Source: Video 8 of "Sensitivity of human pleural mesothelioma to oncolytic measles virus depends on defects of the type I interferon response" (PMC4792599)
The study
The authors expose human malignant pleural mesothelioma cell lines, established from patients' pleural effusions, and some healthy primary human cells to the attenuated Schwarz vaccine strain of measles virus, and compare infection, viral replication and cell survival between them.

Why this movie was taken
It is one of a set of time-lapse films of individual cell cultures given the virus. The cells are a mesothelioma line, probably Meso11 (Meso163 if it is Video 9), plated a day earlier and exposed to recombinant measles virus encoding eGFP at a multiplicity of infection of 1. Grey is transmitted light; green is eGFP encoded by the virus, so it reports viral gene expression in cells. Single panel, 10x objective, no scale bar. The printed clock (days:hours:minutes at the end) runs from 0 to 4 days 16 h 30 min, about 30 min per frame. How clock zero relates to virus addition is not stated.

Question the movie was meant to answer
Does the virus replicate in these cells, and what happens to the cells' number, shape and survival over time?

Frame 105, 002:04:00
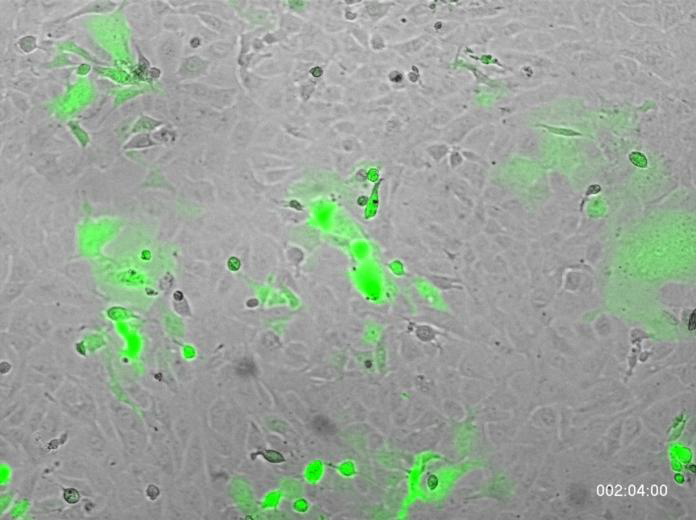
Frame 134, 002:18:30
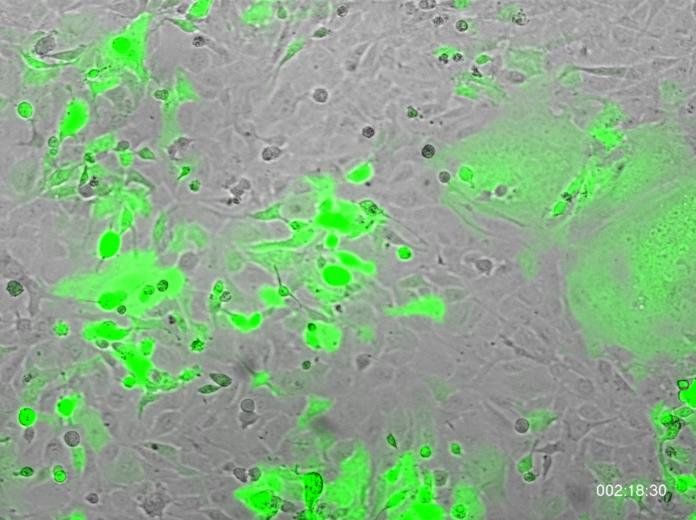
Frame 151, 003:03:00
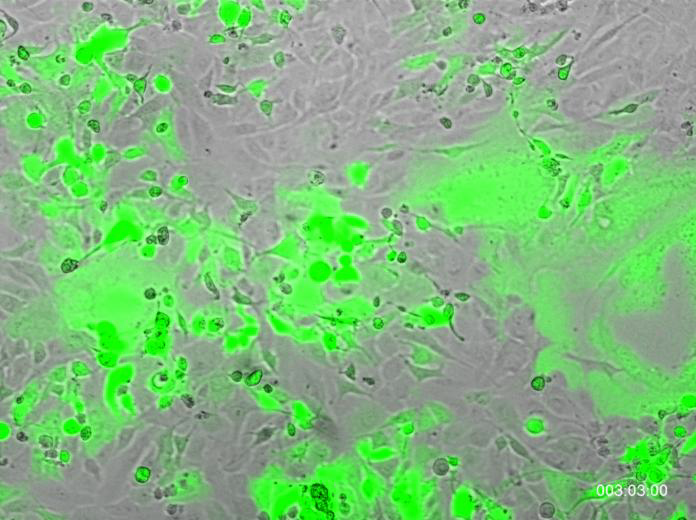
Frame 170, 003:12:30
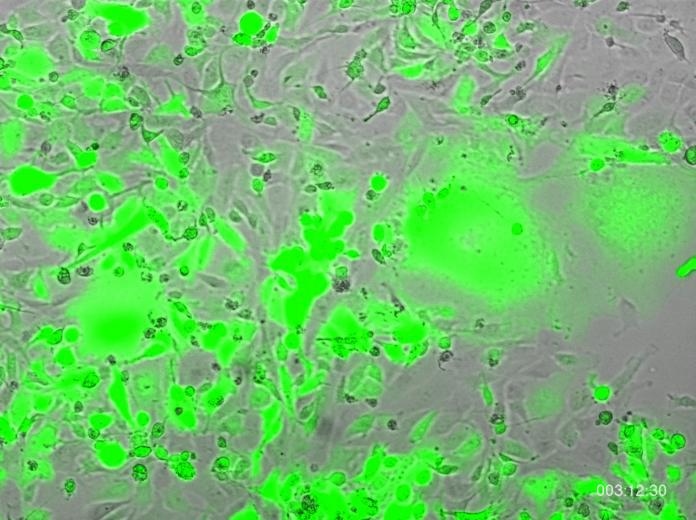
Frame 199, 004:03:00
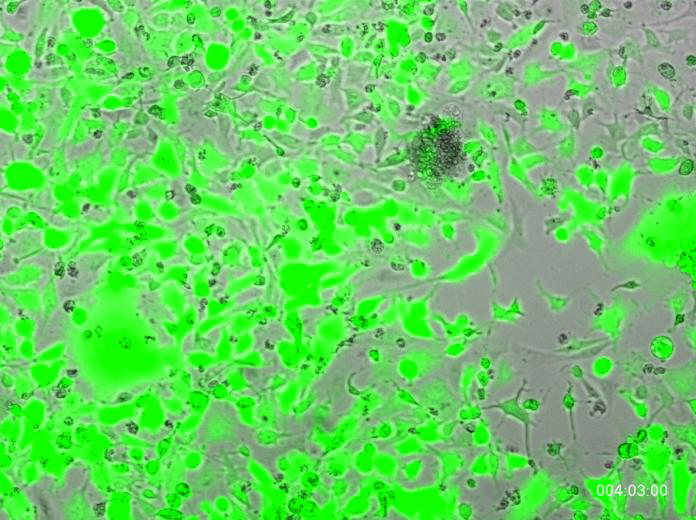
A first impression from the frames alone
The same virus spreads in two ways in one dish: one giant, smooth syncytium at right, many separate bright cells at left and centre. Seen: from about frame 84 the right focus becomes a smooth, evenly dim area many cells wide. The left and centre foci mostly add small, bright, unequally lit cells through frame 226, with only modest fused areas. Known: fusion depends on H/F at the surface, receptor density and cell contact. Inference: the sheet may be a mosaic of fusion-competent and fusion-poor cells. Alternatively, as each early focus probably began from one or few genomes, the right one may have been founded by a more fusogenic variant. With only one giant syncytium, chance is also possible.

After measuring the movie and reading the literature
Measles-infected tumour cells: fused sheets beside separate cells
In one filmed field of mesothelioma cells, measles virus produced three clear smooth sheets that look like fused cells, two at right that merged and a smaller one at left, while many infected neighbours looked separate, for reasons the film cannot settle.

The tests that would settle this cannot be run on the film: there is no membrane, nuclear or receptor label, no virus sequence, and only one field of this line. What follows is therefore mainly a corrected description.

Measles virus spreads by releasing particles or by fusing infected cells with neighbours into syncytia. The first reader saw one giant syncytium at right and mostly separate cells elsewhere, and offered a cell mosaic, a fusogenic variant or chance.

The asymmetry is real in this field. At frames 116-142, 42-47% of green area in the right third is smooth sheet, against 6-12% at left and 0-3% in the centre; the order holds in nine of nine detector settings. The right sheet is not clipped at frames 116-129.

'One giant syncytium' is wrong. Three clear sheets are present at frame 116: two at right, which merge between frames 129 and 136, and one at left, which grows about fourfold by frame 142. Smaller smooth patches appear at lower centre and upper left, so those areas may fuse more than they seem. Nor is the right a fixed fusion territory: separate-looking bright cells lie on or beside the sheets, and after the sheets contract, bright separate objects in their footprint rise from 3 to 17.

The mixture is clear in two of five other movies (Videos 4, 7), weak in one (6) and absent in two (5, 9). This largely fits the paper's statement that Videos 4, 6, 7 and 8 show syncytia and 5 and 9 do not. Mean green identifies this movie as Video 8, Meso11.

A single fusogenic founder is less likely, since a sheet also arose about 520 px away and in other movies, but without sequence it is not excluded. An interferon mosaic is unlikely because Meso11 as a population makes almost no type I interferon or Mx1. I infer ordinary fusion starting at several places, shaped by local contact, cell state and chance; chance alone is a serious rival with three sheets. An early flat, dim look does not reliably mark future sheets: one of three sites fits, one is ambiguous and one does not.

The paper scores syncytia per line and plots field means. The other papers opened concern receptor, translation and a host inhibitor of fusion. Seven searches found no side-by-side description, but sheets beside unfused cells are expected biology, so interest is low.

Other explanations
1. Chance and geometry alone (which cells are hit first, confluence, early start, merging of the two right sheets): about 28%. For: 3 sheets, one field; the right excess is largely one merged pair. Against: separate-looking green cells beside sheets.
2. A more fusogenic viral variant founding the right focus: about 5%. Against: a sheet also arose at left, and sheets arose in 2 other movies. The two right sheets could share a founder. No sequence data, so not excluded.
3. Interferon-response mosaic: about 4%. Against: whole-population data show Meso11 with almost no IFNA1, IFNB1 or MX1 RNA and no Mx1 protein rise. RIG-I and MDA5 RNA do rise modestly, and a rare responding subset is not excluded.
4. Display or focus artefact: about 3%. Against: right-sheet saturation is 0-0.2% at frames 116-129 and a sheet contracts and detaches as a unit.

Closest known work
Nearest opened: PMC4792599 itself. Same movie; syncytia scored per line. What is left as new is only the description of sheets and separate-looking cells together, with three clear sheets, in one field.
PMC5609906 (opened, keyword passages): measles vaccine strain in mesothelioma; H/F and CD46 drive syncytia; nothing found on mixed modes in one dish.
PMC6723339 (opened, keyword passages): tetherin overexpression lowers measles cell-cell fusion, so host factors can set fusion; not natural variation.
Abstracts only: PMC8604190, PMC9861295 (M/F mutations and hyperfusion; relevant to the variant rival), PMC13712803 (RSV/HPIV3 shift between syncytial and cell-free spread with protease context).
Seven searches returned no title or abstract on fused and separate measles-infected cells side by side; this does not cover full texts.

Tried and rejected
Seed look as predictor: of 7 green objects over 900 px at frame 76, 2 had CV below 0.4, (101,216) and (650,253), chosen in hindsight. The right one lies where the right-edge sheet grew. The left one may instead be the bright compact cell seen beside the left sheet at frames 97-129, so my earlier statement that it seeded that sheet is withdrawn. Also against: the upper-right site had no such seed at frame 76 (417 px, CV 0.50), and a third dim object (83,80; CV 0.41) made no large sheet.
Connected-component tracking failed after about frame 125 as foci joined. Detector false positive in Video 9; true negative in Video 5; finds visible sheets in Videos 4 and 7. Bright-object counts cannot tell newcomers from survivors.

